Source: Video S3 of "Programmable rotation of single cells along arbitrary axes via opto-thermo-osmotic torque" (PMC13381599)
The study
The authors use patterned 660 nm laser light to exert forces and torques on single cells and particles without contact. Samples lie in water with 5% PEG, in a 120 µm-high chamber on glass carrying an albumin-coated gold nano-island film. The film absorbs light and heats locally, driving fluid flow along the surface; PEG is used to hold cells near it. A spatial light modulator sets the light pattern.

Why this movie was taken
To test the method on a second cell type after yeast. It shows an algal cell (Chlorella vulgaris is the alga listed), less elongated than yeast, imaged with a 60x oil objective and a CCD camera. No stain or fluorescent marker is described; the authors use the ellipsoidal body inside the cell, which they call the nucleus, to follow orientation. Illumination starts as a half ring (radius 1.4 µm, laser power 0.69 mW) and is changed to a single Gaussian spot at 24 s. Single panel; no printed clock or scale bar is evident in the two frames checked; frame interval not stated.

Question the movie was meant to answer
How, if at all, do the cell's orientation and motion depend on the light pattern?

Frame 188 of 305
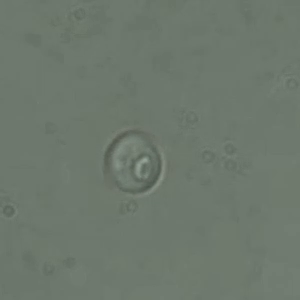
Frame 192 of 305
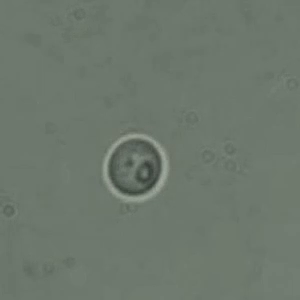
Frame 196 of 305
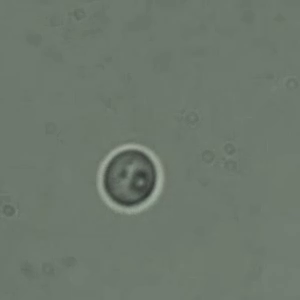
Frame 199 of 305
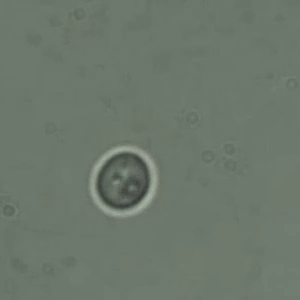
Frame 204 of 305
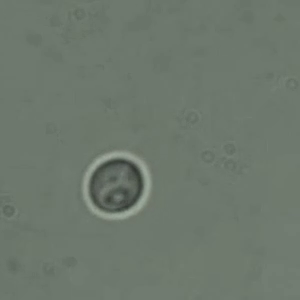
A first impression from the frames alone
The line of travel lies in the plane of the new tumble, as expected for a cell held beside one hot spot. Frames: between about 188 and 207 the cell moves about half a diameter along a diagonal. In the later repetitive tumbling the inner body sweeps to and fro along nearly the same diagonal: one side at 241 and 264, near the centre at 250 and 305, the opposite side at 252, 272 and 296. The in-plane part of the new roll axis is therefore roughly perpendicular to the displacement. Before 192 the body stayed on one flank, so the axis pointed elsewhere. Known: a single off-centre heating beam can roll a cell about an axis parallel to the surface and perpendicular to the line joining cell and beam. Inference: the displacement may point along the line between cell and spot, so the move that resets the holding point would also set the new axis. The earlier notes treat position and axis as separate changes.

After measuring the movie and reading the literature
One alga's shift and tumble happen to line up
When the light changes from a half ring to a spot, one algal cell slides half its width and then rolls roughly along that same line, but the one yeast cell given the same switch slides in a similar direction and appears to roll nearly at right angles to it, so a slide probably does not tell us the roll.

The test that would settle this, the bearing of the spot from the alga, cannot be run: the movie does not show the spot and I could not recover it. The evidence is one alga and one switch.

In that alga the observation holds. When the half ring gives way to a spot, the cell slides about half its diameter (27-28 of ~55 px) down and left along 140-145 degrees, with the background still. In the later tumbling the inner body travels to and fro along 142 degrees read by eye, 147 degrees by automated matching and 159 degrees by optical flow. The match is therefore within about 0-19 degrees. It is not steady: the first cycle runs along 124 degrees and the next two along about 152. Before the switch, motion inside the cell ran vertically.

The known part of the interpretation is in the paper: a particle beside a hot spot rolls about an axis parallel to the glass and perpendicular to the line joining it to the spot. In Video S1, where the spot is drawn, I found this at 4 of 4 placements of one sphere, within 3-11 degrees.

The added step, that the slide itself points along that line, did not repeat. In Video S2 the single half-ring-to-spot switch of one yeast cell moved it along 155 degrees, near the alga's direction, while its long axis lay at 136-142 degrees. The authors draw that long axis as the roll axis, with the spot to its lower right, off the slide line. So the yeast slid almost along its roll axis, whereas the alga slid across its own. Two switches back to the half ring also failed to align. In S1, two of three moves missed the new roll plane by 50 and 61 degrees. The third missed by only 18, which is no worse than the alga's poorest estimate, and these moves may have been made by the operator.

The yeast result has a weakness. Interior motion in its spot phases is poorly resolved, and unusable in the phase after the switch, so that roll axis rests on the outline and on the authors' drawing.

My reading, an inference, is that the slide records where the new pattern holds the cell, while the axis follows the spot's bearing, the cell's long axis, or both. The alga's mean outline axis, 51 degrees, is perpendicular to its sweep, as the paper's major-axis rotation would give; Figures 4 and S5 place the spot along the minor axis. With an aspect ratio of 1.09, shape and bearing cannot be separated. A match within 15 degrees arises by chance about once in six. A version limited to nearly round cells stays open. The geometry is real, mostly explained by the source paper, and of low interest.

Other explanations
(1) First reader's inference: the shift lies on the cell-spot line, so one move sets both place and axis. For: agreement within ~0-19 deg in 1 of 1 alga switch, and 1 of 3 S1 moves within 18 deg. Against: 1 of 1 yeast half-ring-to-spot switch, with the shift nearly parallel to the roll axis and the spot drawn off the shift line. Could still hold for this near-round cell; ~0.2. (2) Axis set by the cell's long axis, the paper's account of Gaussian rotation. For: mean outline axis 51 deg is perpendicular to the 142 deg sweep. Against: aspect only 1.09, and the outline rocks by ~+/-35 deg. It cannot be separated from spot bearing here; ~0.5 that shape matters. (3) Drift: rejected, background fixed. (4) Repeated or spliced frames: none; no frame difference below 0.05 or above 3 times the median. (5) Chance: two unrelated lines fall within 15 deg of each other about once in 6 (inference), so one switch carries little weight.

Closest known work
Nearest: PMC13381599, the source (opened). Same: an off-centre hot spot rolls a particle about an in-plane axis perpendicular to the line joining them, shown with PDMS spheres and modelled for ellipsoids. Differs: it claims no link between the shift on switching and the new axis. Left as new: only the coincidence of shift and roll plane in one alga, which the yeast does not repeat. PMC10189788 (opened by keyword): review from the same group of optothermal rotation, including rotation about axes parallel to the substrate; no shift-axis relation on switching in the passages read. PMC13161375 (search opening only, not opened): scanned laser spot, helical thermoviscous flow, a different drive. PMC9882580 (search opening only, not opened): preprint of the same review.

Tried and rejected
A gradient-threshold mask failed on the low-contrast cell before frame 192; replaced by a combined mask and ellipse fits. Red-minus-green images showed only the cell's changed contrast, so no spot could be located. Registering the S2 and S3 backgrounds, to carry the Fig. 3 spot into S3, failed (correlation -0.02, error 0.98). Interior matching, added after the first check, works on the alga (ratio 5.6) but gives wide intervals on yeast spot phases, so it neither confirms nor refutes the yeast axis; the negative there is uninformative. No full 3D axis fit was made, because front and back of the cell could not be told apart reliably.

